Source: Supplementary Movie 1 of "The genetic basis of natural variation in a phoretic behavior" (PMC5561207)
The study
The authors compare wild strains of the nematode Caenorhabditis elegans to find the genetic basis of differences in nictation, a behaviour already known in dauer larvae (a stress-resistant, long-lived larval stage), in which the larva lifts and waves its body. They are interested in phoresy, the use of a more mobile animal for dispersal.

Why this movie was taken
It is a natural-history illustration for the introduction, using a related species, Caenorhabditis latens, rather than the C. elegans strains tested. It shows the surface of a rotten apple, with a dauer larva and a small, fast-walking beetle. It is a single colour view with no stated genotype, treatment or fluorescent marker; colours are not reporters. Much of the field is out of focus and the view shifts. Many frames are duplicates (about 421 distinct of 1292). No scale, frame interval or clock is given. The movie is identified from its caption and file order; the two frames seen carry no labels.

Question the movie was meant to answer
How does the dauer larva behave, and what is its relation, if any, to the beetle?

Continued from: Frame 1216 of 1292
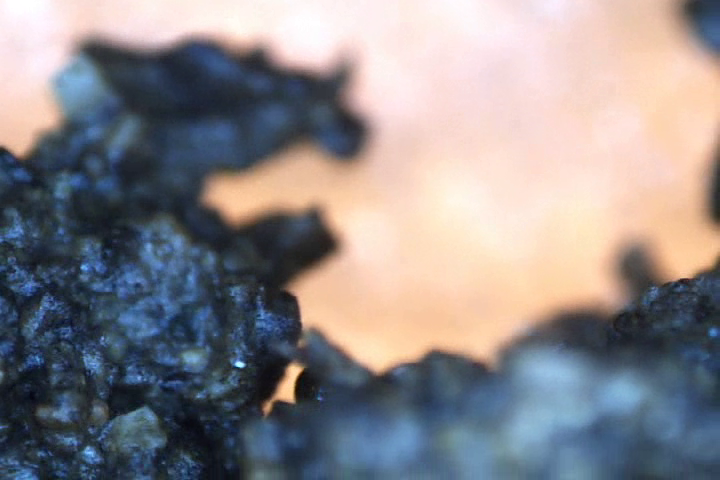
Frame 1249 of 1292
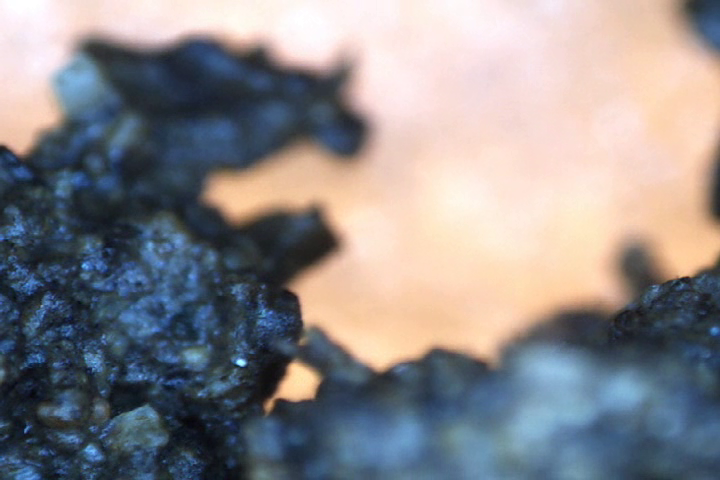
The beetle completes its withdrawal and passes out of sight behind the nearer lump, taking any rider with it. The rot walls hold still, so the movement is its own. The last glints fade first, then the curved rim of its dome slides away from the wall and disappears about two-thirds through the interval. The gap it had been blocking is left open to the backlight, and the beetle neither returns nor visibly crosses it again. A smooth, continuous exit fits walking along the lump's hidden face, although no leg is resolved.

No larva is left standing on the vacated rim or wall, which suits the rider having stayed aboard, but the part of the dome where it stood was already hidden.

On the opposite rim the tiny, slender structure changes posture while the rot beside it stays still: it stands steeply early on, fades, then leans over later and fades again. A dauer waving from its tail would do this, though a hypha stirred by air is possible.

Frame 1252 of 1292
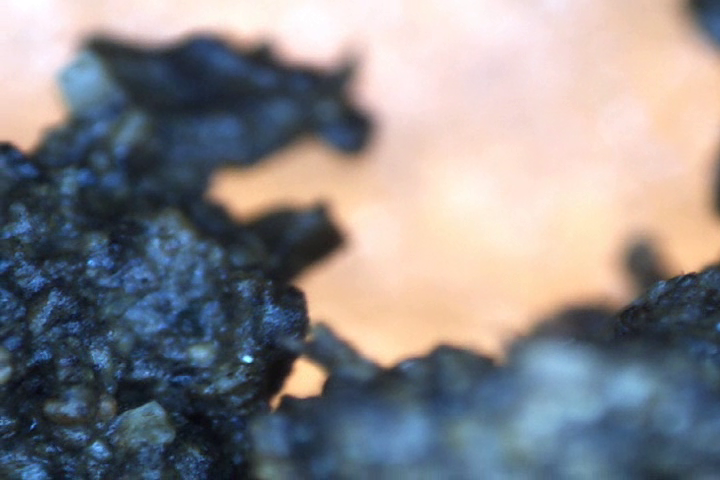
The beetle remains out of sight behind the nearer lump, and little changes in so short an interval. The small backlit gap it vacated keeps its shape and stays open, with no leg, antenna or dome crossing it. The whole scene slides slightly as the view moves, but the bright fleck, angular granule and gap edges keep their spacing, so this shift is not animal movement. The beetle could be resting or still walking under cover.

Two tiny, slender structures are faintly present on the rot away from the gap, one leaning on the opposite rim and one just clear of the neighbouring mound. Either could be a raised dauer, but only three frames pass, too few to show waving. The stubby projection above the gap and the blunt one on the opposite rim shift with the rot and do not bend, which suits debris.

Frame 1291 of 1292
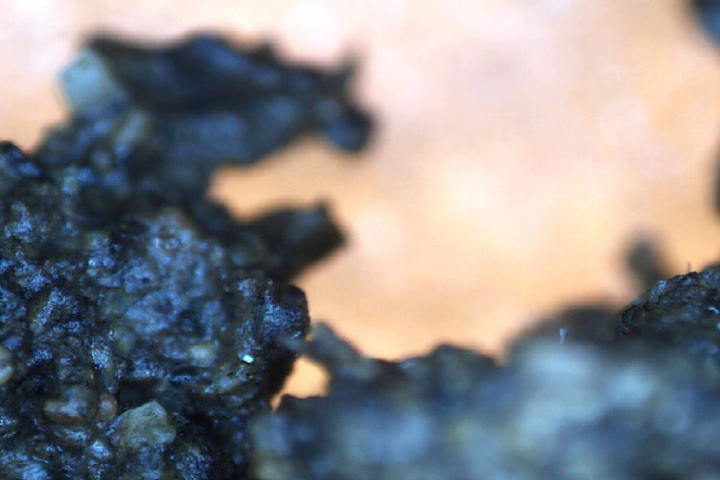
Dauer larvae are probably nictating from the rot itself, on two neighbouring rises away from the beetle's former gap. On the opposite rim a tiny, pale, slender structure leans at first, nearly fades to a point, then stands upright, fades again and ends upright, while the surrounding rot holds still. A second fine line stands on the neighbouring mound from the start of the interval. It leans one way, lengthens, leans the other way and ends upright. The two do not move together, so a shared draught or a shift of the view is an unlikely cause.

A dauer anchored by its tail would tilt this way as dorsal and ventral body-wall muscles contract in turn, and its thin body would shorten to a point when it swung toward the viewer. The first one's forked tip is probably two postures blended in one frame. No head or tail is resolved, so a hypha remains possible.

The beetle stays out of sight and its gap stays open. These larvae have no carrier within reach, which shows the ordinary waiting posture beside the rider seen earlier on the beetle.

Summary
Rotten apple houses a working dispersal partnership: a small beetle carries a slender larva that waves from its back. In C. elegans, crowding, hunger and heat make larvae become dauers, which can stand on their tails and wave, improving their chance of boarding a passing animal. To frame 373, a dark body with thin reddish limbs shifts beside a crevice. By 544 a glossy, domed beetle has crossed the gap and is climbing the wall, with a fine strand hanging from its trailing rim. That strand is anchored on the dome while its free part hangs, hooks, curls and straightens (to 925). The beetle meanwhile rocks twice, turns and pauses. It then walks up the wall with the larva trailing behind (by 1054) and into the upper opening, where the larva stands clear of the dome and bends (by 1126). The larva shortens out of view (by 1147). The beetle pauses, withdraws behind nearer rot and disappears about two-thirds of the way between 1216 and 1249. Other slender structures wave from the rot itself: one beside the granules (to about 913) and two on the far rim and mound near the end.

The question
The movie answers it: the larva nictates while attached to the beetle and is carried as it walks. The movie's caption names it a C. latens dauer nictating on the beetle's back. The frames support this because the slender body moves with the beetle, bends smoothly without joints, reaches past the beetle's outline and passes in front of a pale granule (1066–1090), which neither a reflection nor a wall fibre could do. Species and stage come from the caption, and head and tail are not resolved. The movie does not show boarding, disembarking or arrival at new food, so it demonstrates riding over one piece of rot, not completed dispersal. The strands in the crevice before 373 are mostly legs; one pale, swinging strand (256–319) may be the same larva.

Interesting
The rider keeps waving after it has boarded. In another Caenorhabditis species found on sap beetles, attached dauers sit mostly on the wing cases, often clustered and nearly motionless until prodded or wetted [PMC13138117]. A single exposed larva may behave differently from a sheltered cluster, or this one may be newly aboard, or ready to leave. Filming lone and clustered riders from boarding onward, at known humidity, would separate these.

The rider holds on while the beetle rocks, turns and squeezes through gaps. Tail adhesion by a thin water film is a guess. Counting losses from beetles in dry and humid arenas, with and without narrow gaps, would test whether the film or scraping limits the ride.

The strand beside the granules waved for hundreds of frames and was gone once focus returned (937), shortly before the beetle began its climb. The loss happened out of focus, so any link to the beetle is unproven. Fixed-focus filming with and without beetles, plus separate tests of vibration, odour and air movement, could show whether waiting dauers respond.

